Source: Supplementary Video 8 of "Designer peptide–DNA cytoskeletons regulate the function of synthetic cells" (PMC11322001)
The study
The authors assemble short fibre-forming peptides (Fmoc-FF, called FF), alone or with peptide–DNA crosslinkers, into filament networks that stand in for the actin cytoskeleton. They examine these networks in bulk solution and inside cell-sized water-in-oil droplets, and use small probe particles to test how the networks affect cargo. There are no living cells.

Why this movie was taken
It is the bulk reference for the droplet particle experiments. Fluorescent green polystyrene microspheres, 1 µm across with carboxylic acid surface groups, were mixed with FF filaments without DNA crosslinker and without droplet confinement. Confocal time lapse, single panel. Red is presumably the peptide filaments (Nile red stain in related experiments); the small bright dots are presumably the beads, which appear yellowish to white here. The cyan tint along some filaments is not explained. The printed clock runs from 00:00 to 01:39, apparently min:s (stated duration 100 s). Scale bar 50 µm. The logo at lower left is not part of the sample.

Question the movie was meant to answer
How do the beads behave within a bulk peptide network, and do they interact with the filaments?

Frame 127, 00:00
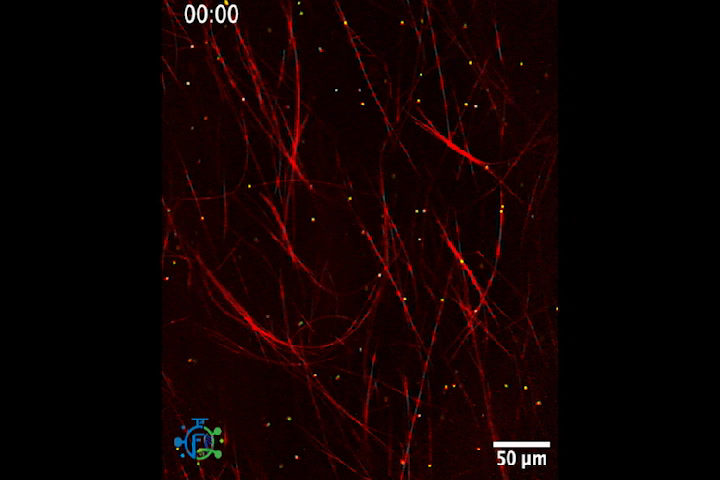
The peptide filaments have already assembled into an open, loosely bundled network, with the beads scattered through it. Fmoc-FF is known to self-assemble by aromatic stacking and hydrogen bonding into thin fibrils, which associate sideways into larger ribbons and bundles (PMC9505424). Unlike actin in a cell, this network has no motors or nucleotide-driven turnover, and no DNA crosslinker is present here, so bundling and entanglement probably hold it together.

Many filaments extend for tens of micrometres or more and share a rough lengthwise orientation, perhaps set by flow during loading. Several converge into thicker bundles that splay at their ends, and one bundle bends in a broad arc, so these assemblies can hold a smooth curve without visibly breaking.

The 1 µm beads are mostly single. Many lie in gaps far wider than themselves, while others coincide with filaments; one frame cannot tell attachment from chance overlap. Both the bead surface and the peptide's terminus carry carboxyl groups, so repulsion is plausible if they are ionised, though hydrophobic sticking could oppose it.

The test is mobility. In water, a free bead should wander roughly 13 µm over this recording, whereas a bound bead should stay put or follow its filament. Gaps this wide should cage few beads by size alone.

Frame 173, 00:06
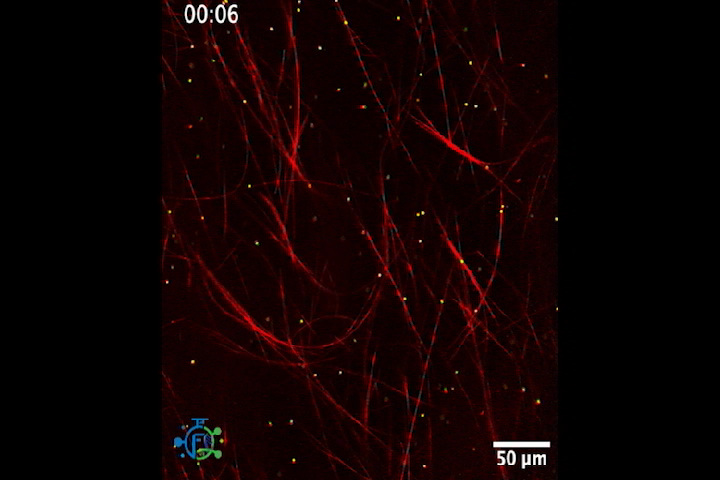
Two bead populations are starting to separate: some are diffusing through the fluid, while others are held by the peptide. Over six seconds, beads in the gaps shift by a few micrometres in differing directions, about what Brownian motion in water predicts (roughly 3 µm), and one near the central gap fades as it leaves the focal plane. The filaments stay put, so neither bulk flow nor stage drift explains this wandering.

By contrast, single beads on the thick bundles, one at a bundle's tip, and a pair along a curved filament barely move. That favours binding or wedging over chance overlap, weakening the idea that carboxyl repulsion keeps the surfaces apart. Hydrophobic sticking is a likely cause, but confinement among fibrils could do the same.

The filaments show no visible growth, breakage or bending, consistent with stiff, passive bundles. Flickering bead hues probably reflect movement between channel scans and focus changes, not chemistry.

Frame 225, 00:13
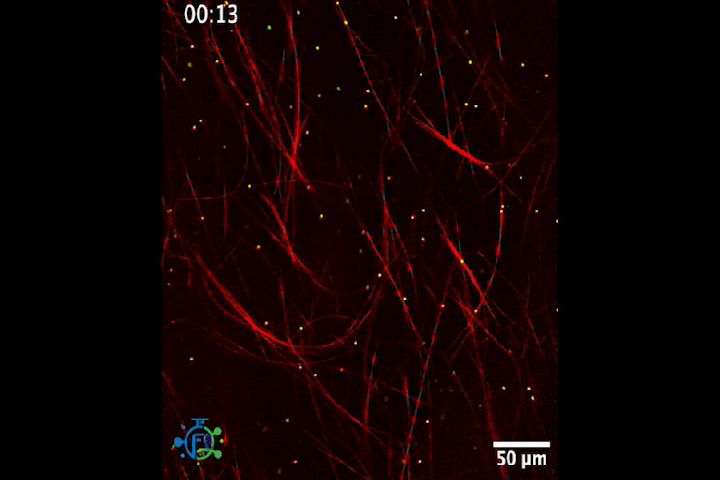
The held beads stay held while the free ones keep spreading, so attachment now looks persistent over 13 seconds. On the thick bundle, at the bundle tip and along the curved filament, the same beads keep their positions. A freely diffusing 1 µm bead in water should wander about 3-4 µm in these seven seconds, so something restrains them; sticking and wedging still look alike.

In the central gap, two neighbouring beads drift from about 4 to 11 µm apart, showing that they diffuse independently and were not a bound doublet. Other beads move roughly 2-6 µm in different directions, one fading and another brightening as they cross the focal plane.

One bead beside a forked bundle slips about 7-8 µm along its edge, so proximity alone does not cause capture; it may lie at another depth. The filaments remain still, and I see no clear capture or release, suggesting exchange between the two populations is slow.

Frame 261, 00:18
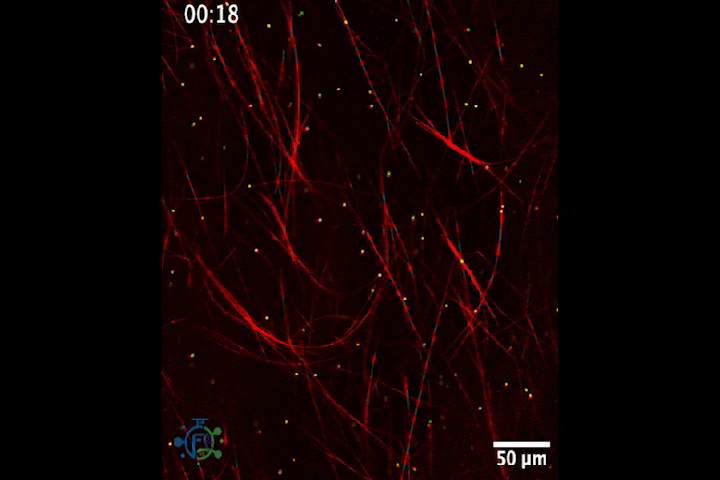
The bead-filament contacts are holding while unbound beads keep diffusing, and the two behaviours now sit side by side. Near the filament crossing beneath the broad arc, one bead stays put on a strand. Its neighbour, roughly 15 µm away, drifts progressively about 7 µm away from the crossing. That is a long excursion for five seconds of free diffusion (about 3 µm expected), so a loose contact letting go is possible, but chance or slight local flow could also explain it.

Most other mobile beads shift a few micrometres in differing directions, suggesting that the fluid between bundles is close to water in viscosity. The beads on the thick bundle, at the bundle tip and along the curved filament remain fixed, extending their hold to 18 seconds.

One caution is that a few still beads have no obvious filament beneath them. Thin, poorly stained fibrils or the chamber surface could be holding these, so immobility alone does not prove peptide binding. The network itself does not visibly change.

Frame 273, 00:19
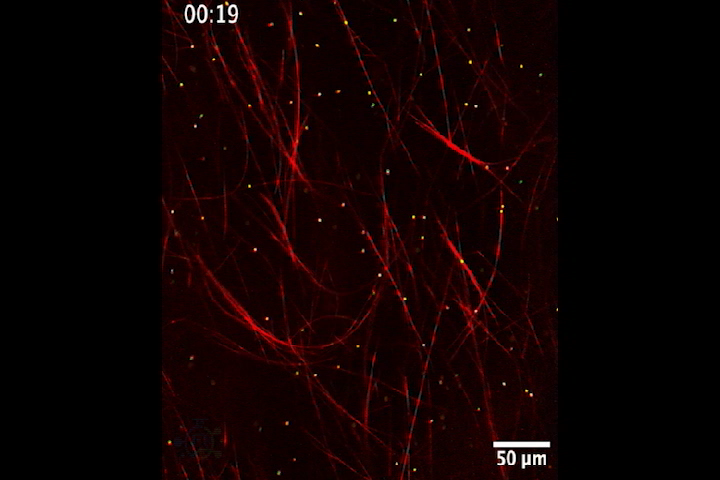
The network is mechanically at rest in this one-second step, while the unbound beads keep jiggling. A free 1 µm bead in water should wander only about 1-1.5 µm in this time, and most mobile beads shift by roughly that or less. A few move a little further, and one comes into focus about 18 µm from the thick bundle's tip, probably by diffusing vertically. The beads held at that tip, on the other thick bundle and along the curved filament stay where they were.

The bead that had been drifting away from the crossing beneath the broad arc now shifts only slightly, with no clear continuation outward. That weakly argues against steady local flow, leaving chance or a loosened contact as likelier explanations.

The long filament that now shows clearly near the lower left was hidden by the fading overlay, so its appearance is not peptide assembly.

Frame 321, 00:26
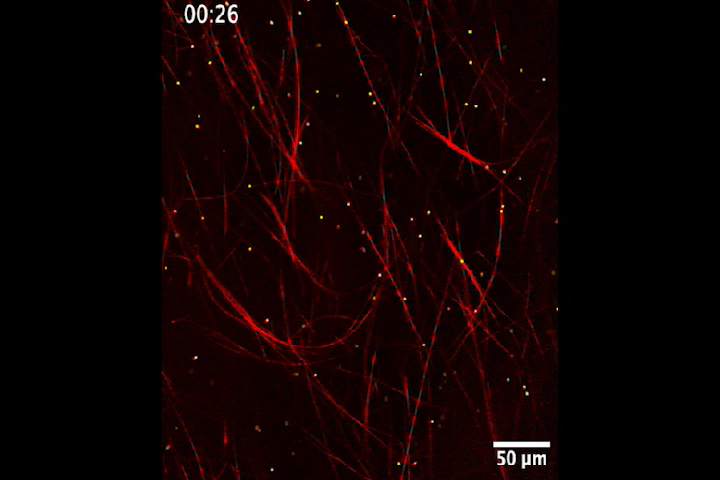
The peptide network stays at rest, but one contact may now be loosening. Where filaments converge on the upper-left bundle, a bead first appears faint, holds its place on the bundle and brightens as it nears the focal plane. Only in the last two to three seconds does it shift about 3-4 µm to the bundle's side. That pause followed by a move suggests release from a weak contact or shallow wedge, but the depth change means it may never have been attached.

On a long filament nearby, two neighbouring beads jitter by only 1-2 µm, slightly less than free diffusion predicts, so they may be loosely tethered.

The free population still behaves as if in a water-like fluid: two beads near the centre separate from about 9 to 16 µm, and another beside a filament fades out of focus. Beads at the thick bundle's tip, on the other bundle and along the curved filament remain held at 26 seconds, so escape from those contacts is slow.

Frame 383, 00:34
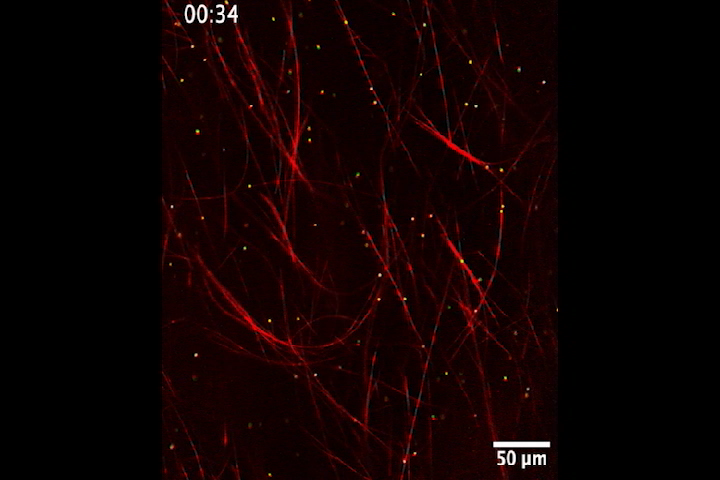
The bead that seemed to be loosening from the upper-left bundle keeps moving away, ending about 8 µm from its 00:26 position. This gradual drift is plausible for diffusion after leaving a weak contact, but it still cannot show whether the bead was ever bound. A second bead beside the same bundle shifts about 4 µm, so the pair closes from roughly 16 to 9 µm apart; chance diffusion explains this without attraction.

The two neighbours on the long filament now behave differently: one moves about 4 µm while the other barely shifts. That weakens my suggestion that both were loosely tethered.

The firmly held beads, at the thick bundle's tip, on the other bundle and along the curved filament, remain fixed at 34 seconds. So do beads on thinner filaments, including one on the long filament at the left, so retention does not require a thick bundle. The network itself remains still, and I see no clear new capture.

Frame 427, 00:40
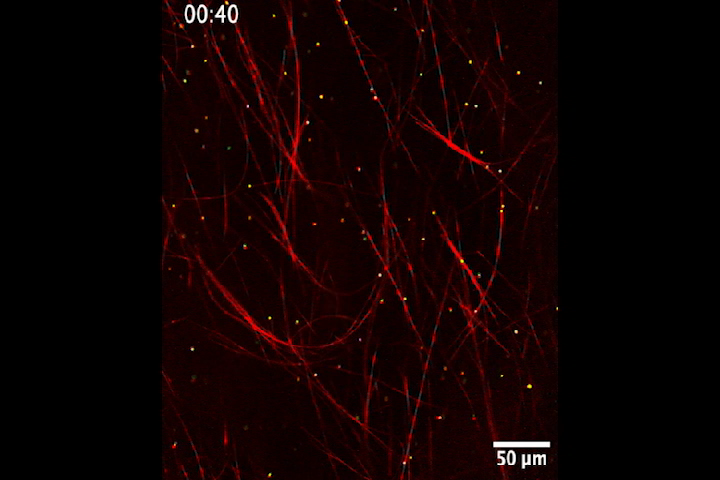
The free beads are now meeting by chance while the anchored population holds. In the open gap at the lower right, two beads wander within about 6 µm of each other, change relative orientation, and finish as one bright spot. They may have touched, but overlap at different depths would look the same, and nothing yet shows adhesion.

The two neighbours on the long upper filament close from about 11 to 5 µm by 00:38, then end about 7 µm apart, while staying beside it. Both move, so neither looks firmly bound; sliding along the filament and free diffusion nearby remain hard to separate. Beside the upper-left bundle only one bead stays clearly in focus, so the possible release there can no longer be followed with confidence.

Beads at the thick bundle's tip, on the other bundle, along the curved filament and beside the filament crossing remain fixed at 40 seconds. The network does not visibly deform, so a stiff, static scaffold still fits.

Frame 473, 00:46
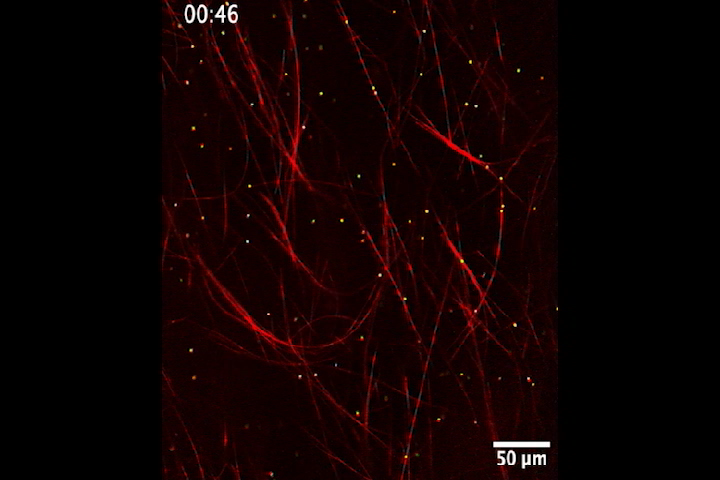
The network makes its first clear small move, while the free beads keep diffusing and the held beads keep their contacts. The upper part of the long upper filament slips sideways by about 0.7 µm between 00:43 and 00:46, and its neighbours do not. A bead held near its top shifts the same way by about half a micrometre. A bead stuck to the chamber surface should not follow a filament, so this favours real attachment to the peptide. The cause of the slip is not visible; release of a stored bend or a local tug are guesses.

The pair in the lower-right gap now argues against adhesion. Their single bright spot resolves into two beads about 6 µm apart, so the earlier merging was a brief encounter or overlap at different depths. The two beads on the long upper filament stay roughly 4-7 µm apart and within about 3 µm of it, though six seconds cannot exclude free diffusion alongside it.

Just beyond the thick bundle's tip, a bead lingers, then shifts about 6 µm to the crossing at the top of the curved filament. It is a candidate for capture, if it remains. Beads at the tip, on the other thick bundle and along the curved filament remain fixed at 46 seconds.

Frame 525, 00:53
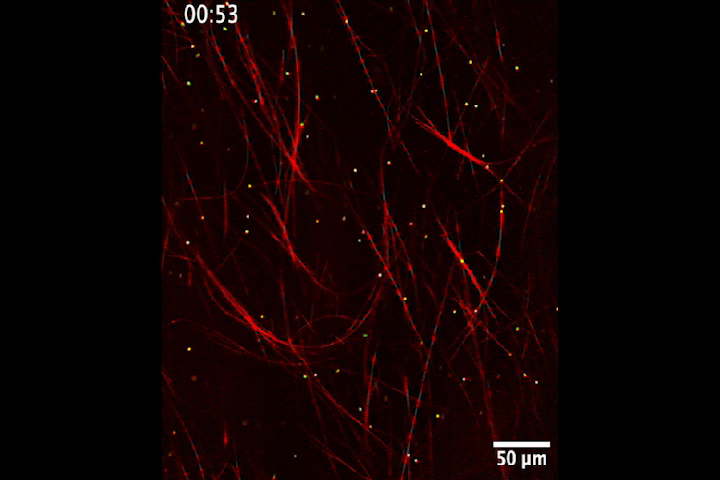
The bead that reached the crossing at the top of the curved filament has stayed within about 2 µm for seven seconds, when free diffusion predicts 3-4 µm. This strengthens the case for capture, probably by surface sticking or wedging between crossing bundles, though chance is not excluded.

The pair on the long upper filament also stays beside it, remaining within about 4 µm of each other while changing relative orientation. That supports loose restraint, but does not show whether the beads touch. A bead beside the upper-left bundle likewise shifts less than 3 µm and stays against its edge.

Free beads elsewhere wander roughly 5-6 µm in different directions, and the lower-right pair separates from about 6 to 12 µm, further evidence against bead-bead adhesion. The firmly held beads at the bundle tip, on the other thick bundle and along the curved filament remain fixed at 53 seconds, and the network stays still.

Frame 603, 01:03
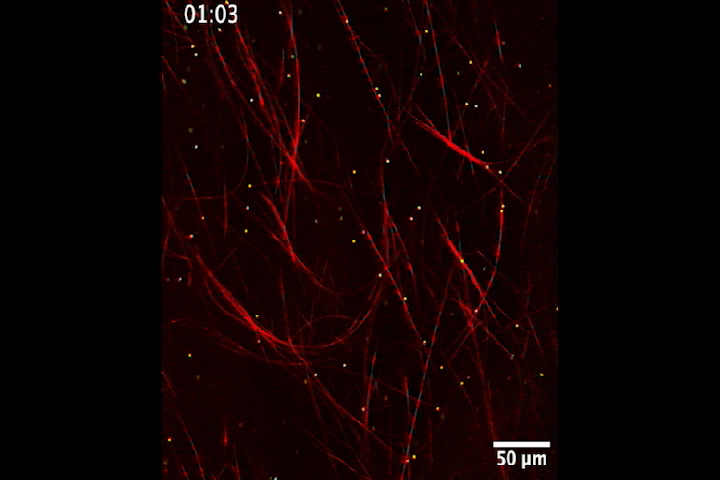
One free bead comes to rest in this interval, while the candidate capture at the top of the curved filament fails. In the narrow gap between two filaments next to the long upper one, a bead that had been wandering by about 1 µm each second stops at about 01:00 and then keeps its place to within about 0.1 µm for three seconds. No stained filament lies directly beneath it, so an unseen fibril or the chamber surface could be holding it. Three seconds is brief, but the stillness is far beyond a slow stretch of diffusion.

The bead at the curved filament's crossing leaves between about 00:54 and 00:58, moving about 7 µm back to where it lingered before. I gave its pause too much weight: it may have been a weak, reversible contact or simply slow stretches of a random walk.

The bead beside the upper-left bundle shifts only about 3 µm in ten seconds, and barely moves after 01:00, where it sits beside a splayed strand. Wedging or surface sticking could hold it there. The pair on the long upper filament stays close to it, with spacing fluctuating between roughly 2 and 7 µm, so neither firm binding nor a rigid doublet fits. Beads at the thick bundle's tip, on the other thick bundle and along the curved filament remain fixed at 01:03.

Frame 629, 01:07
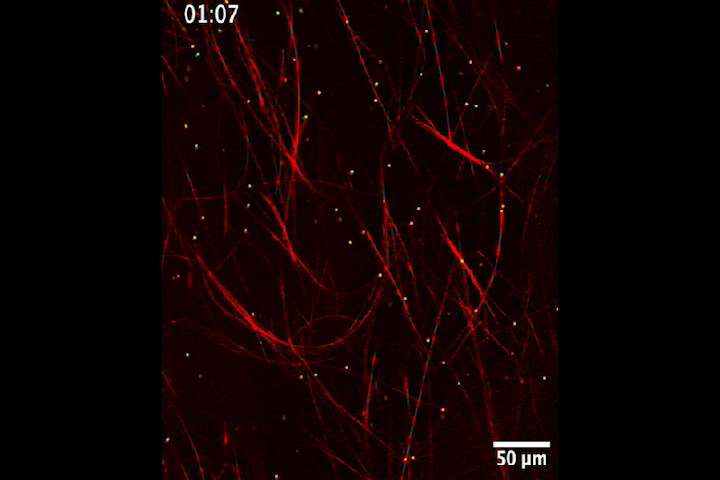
The network is still at rest, and two possible restraints on beads now look weaker while the new arrest looks firmer. Beside the upper-left bundle, the bead I thought might be wedged starts moving again, drifting outward along the splayed strand by about 4 µm. Free diffusion predicts about 2.7 µm in four seconds, so the earlier pause probably reflects a shallow contact or no contact at all.

The pair on the long upper filament separates from about 6 to 13 µm, mainly along the filament, while one bead ends a few micrometres to the side. That rules out a lasting doublet and weakens my case for lateral restraint.

The bead that stopped at about 01:00 in the gap beside the long upper filament still has not moved, seven seconds in which free diffusion predicts about 3.5 µm. Further up the upper-left bundle, another bead comes into focus and then stays within about 1 µm, though three seconds is too brief to call capture. Beads at the thick bundle's tip, on the other thick bundle and along the curved filament remain fixed at 01:07, so durable retention is limited to a subset of beads.

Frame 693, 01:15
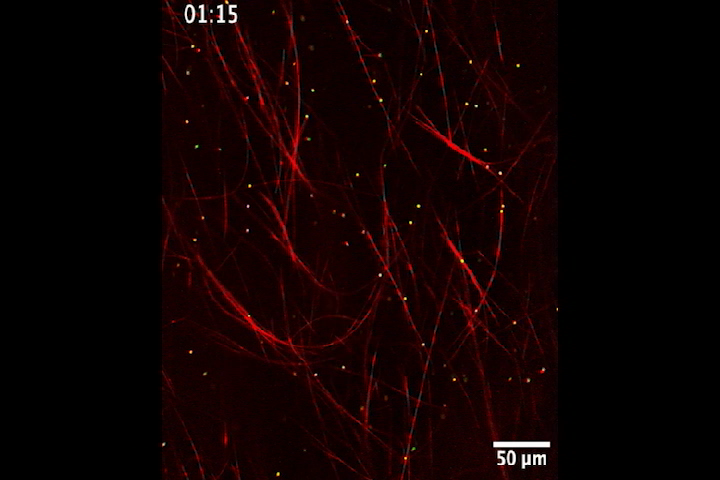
The network stays at rest, and on the upper-left bundle the picture points to weak restraint more than to simple binding or freedom. The bead higher on that bundle moves about 4-5 µm along it before largely settling, yet strays only about 1 µm sideways. This fits sliding against the surface or confinement between strands, though one track could do so by chance. The bead near the splayed strand's tip wanders by about 3 µm but ends within 1 µm of its start, where eight seconds of free diffusion predicts roughly 3.7 µm. My suggestion of perhaps no contact at all at 01:07 was probably too strong. Just below the bundle's convergence, a faint bead brightens as it enters the focal plane beside the lower end of a filament.

The bead that left the crossing at the top of the curved filament has not returned; it hovers about 5-6 µm short of it.

The long upper filament's pair ends about 15 µm apart, with both beads again close to it. The durable contacts persist at 01:15, as does the bead arrested at about 01:00, while beads in the gaps keep diffusing.

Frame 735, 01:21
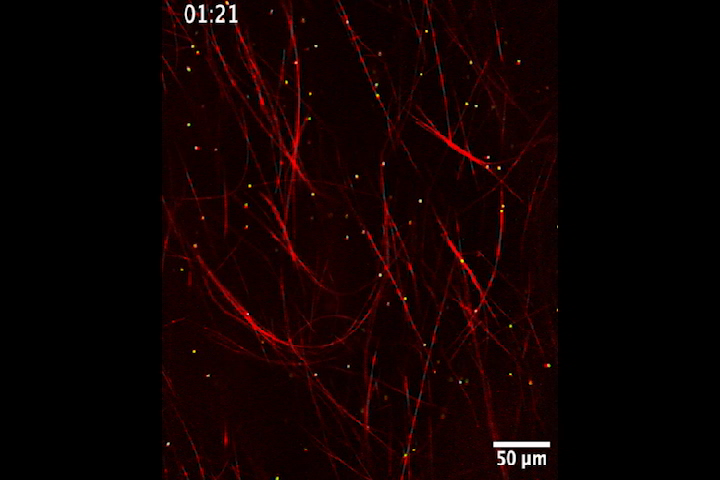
The network stays at rest while one bead comes to a stop at a filament end. Just below the upper-left bundle's convergence, the bead that had been brightening reaches the end of a filament at about 01:16 and then stays within about half a micrometre until 01:21, when free diffusion predicts about 3 µm. Sticking or wedging at the filament's end could hold it, but five seconds is too short to call it durable.

The bead near the crossing at the top of the curved filament drifts further off, from about 6 to 10 µm away, so that contact was not renewed. Another bead approaches the held one at the thick bundle's tip, ending roughly 7 µm from it without visibly attaching.

The long upper filament's pair keeps a spacing of about 16-18 µm for three seconds, then closes to about 8 µm as both beads move toward each other, remaining within several micrometres of the filament. Opposing motion argues against flow or transport; diffusion along or beside the filament fits.

On the upper-left bundle, the higher bead stays within about 2 µm for six seconds, when free diffusion predicts about 3.3 µm. The bead near the splayed strand ends about 3 µm away, which no longer distinguishes restraint from free motion. The durable contacts persist at 01:21.

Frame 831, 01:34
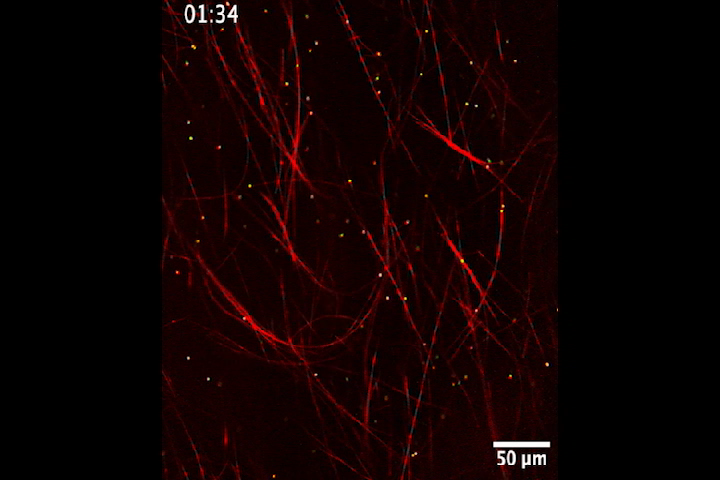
The network stays at rest while retained beads show anything from fixed contacts to loose restraint, and one contact proves reversible. The bead at the filament end just below the upper-left bundle's convergence holds within about half a micrometre from 01:16 to about 01:31, when free diffusion predicts about 5 µm. It then dims, starts to jitter and shifts about 2 µm, so it was probably held for some fifteen seconds and let go.

One bead on the faint thin strand crossing below that bundle does not move in 13 seconds. Another, beside a thin filament flanking the bundle, jitters by only about 2-3 µm, where free diffusion predicts nearly 5 µm; partial wedging or a flexible attachment could explain this.

The higher bead on the bundle moves a few micrometres, partly along it and partly sideways, so sliding remains only a possibility. The bead near the splayed strand ends about 4-5 µm away, as free diffusion predicts.

The long filament's pair closes to about 4 µm, then reopens to about 11 µm, so their approach was not attraction. The durable contacts at the thick bundle's tip, on the other thick bundle and along the curved filament persist at 01:34, and so does the bead arrested at about 01:00.

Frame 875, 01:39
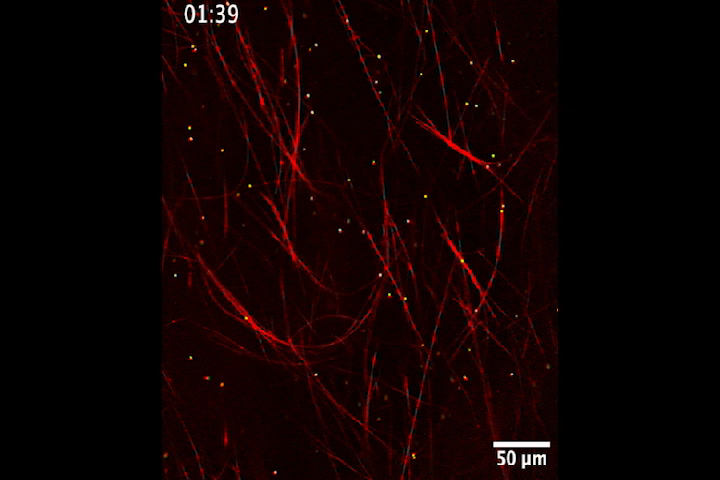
The network ends as it began, open and passive, with its durable contacts intact. Below the upper-left bundle's convergence, the bead that let go of the filament end keeps jittering and finishes about 2-3 µm from where it was held, which supports release. Higher on that bundle, the other bead fades almost completely by about 01:38 with a sideways shift of about 2 µm, so it probably moved in depth. That weakens my case for sliding along the surface. The bead near the splayed strand and its neighbour each stay within about 2 µm, only slightly below the 3 µm expected from free diffusion.

The bead that had lingered about 6-7 µm from the thick bundle's tip moves off by about 5 µm without having reached it. The long filament's pair ends about 9 µm apart, within its usual fluctuation.

Beads at that tip, on the other thick bundle, along the curved filament and on the faint strand keep their places, and the bead that stopped at about 01:00 has now stayed put for 39 seconds. Over the recording, a nearly static bulk network retains a subset of beads, probably by sticking or wedging, while its wide gaps let others diffuse. This movie cannot separate those two mechanisms.

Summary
Fmoc-FF peptide fibrils, probably joined by sideways association and entanglement, form a passive open network without motors, turnover or DNA crosslinks. It was already assembled at 00:00 and showed no visible growth or breakage by 01:39. The whole field drifted less than a micrometre; only the long upper filament clearly moved more, slipping sideways by about 0.7 µm between 00:43 and 00:46.

The 1 µm beads split into two populations within six seconds. Mobile beads spread equally in all directions with a diffusion coefficient of about 0.43 µm²/s, close to the value expected in water, so the fluid between bundles offered little extra resistance. About 16 clear beads stayed fixed throughout, including beads at a thick bundle's tip, on another thick bundle and along the curved filament.

Exchange was rare but visible. One wandering bead stopped at about 01:00 in a gap beside the long upper filament and never moved again. Another stopped at a filament end below the upper-left bundle at 01:16, held for about fifteen seconds, then let go. Other pauses, such as one bead's stay at the curved filament's upper crossing from about 00:45 to 00:54, could be weak contacts or chance. I saw no release of a bead fixed from the start.

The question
The movie answers this partly. Most beads diffuse freely through the bulk network, while a minority remain fixed for 99 seconds, far too long for chance overlap by freely diffusing particles. Half of the 16 fixed beads lie beside a clearly stained filament, against about a fifth of mobile bead positions, so the peptide probably holds many of them. The rest, including the bead that stopped at 01:00, lie on faint strands or no visible filament, so unseen fibrils or the chamber surface may hold those. Sticking and wedging cannot be separated in one focal plane. The movie has no peptide-free, crosslinked or droplet comparison, so it cannot show how those conditions change bead behaviour.

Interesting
First, lasting capture is rare: among some 60-80 mobile beads in view, one clearly arrested for good. Most fixed beads may have been trapped during mixing or assembly, or attachment may face a barrier such as carboxyl repulsion. Confidence is moderate for the pattern, low for the cause. Adding beads before or after assembly, at varied salt and pH, with longer 3D tracking, would test this.

Second, the bead held near the top of the long upper filament moved with it. Relative to fixed beads elsewhere, both shifted by roughly 1 µm over the recording, largely around 00:44. A bead on the chamber surface should not follow, so this is the best evidence here for attachment to peptide. Confidence is moderate, because the shift is about one image pixel. Pulling single filaments while watching their beads would test it.

Third, the broad arc keeps its curvature for 99 seconds without visible fluctuation. Neighbouring bundles may pin a bent, stiff assembly, or it may have assembled curved. Confidence is high for persistence, low for cause. Laser cutting would help: straightening would indicate stored bending stress. The patchy stain and tint along steep filaments repeat at the video's colour-sampling interval, so they are an encoding effect, not peptide structure.

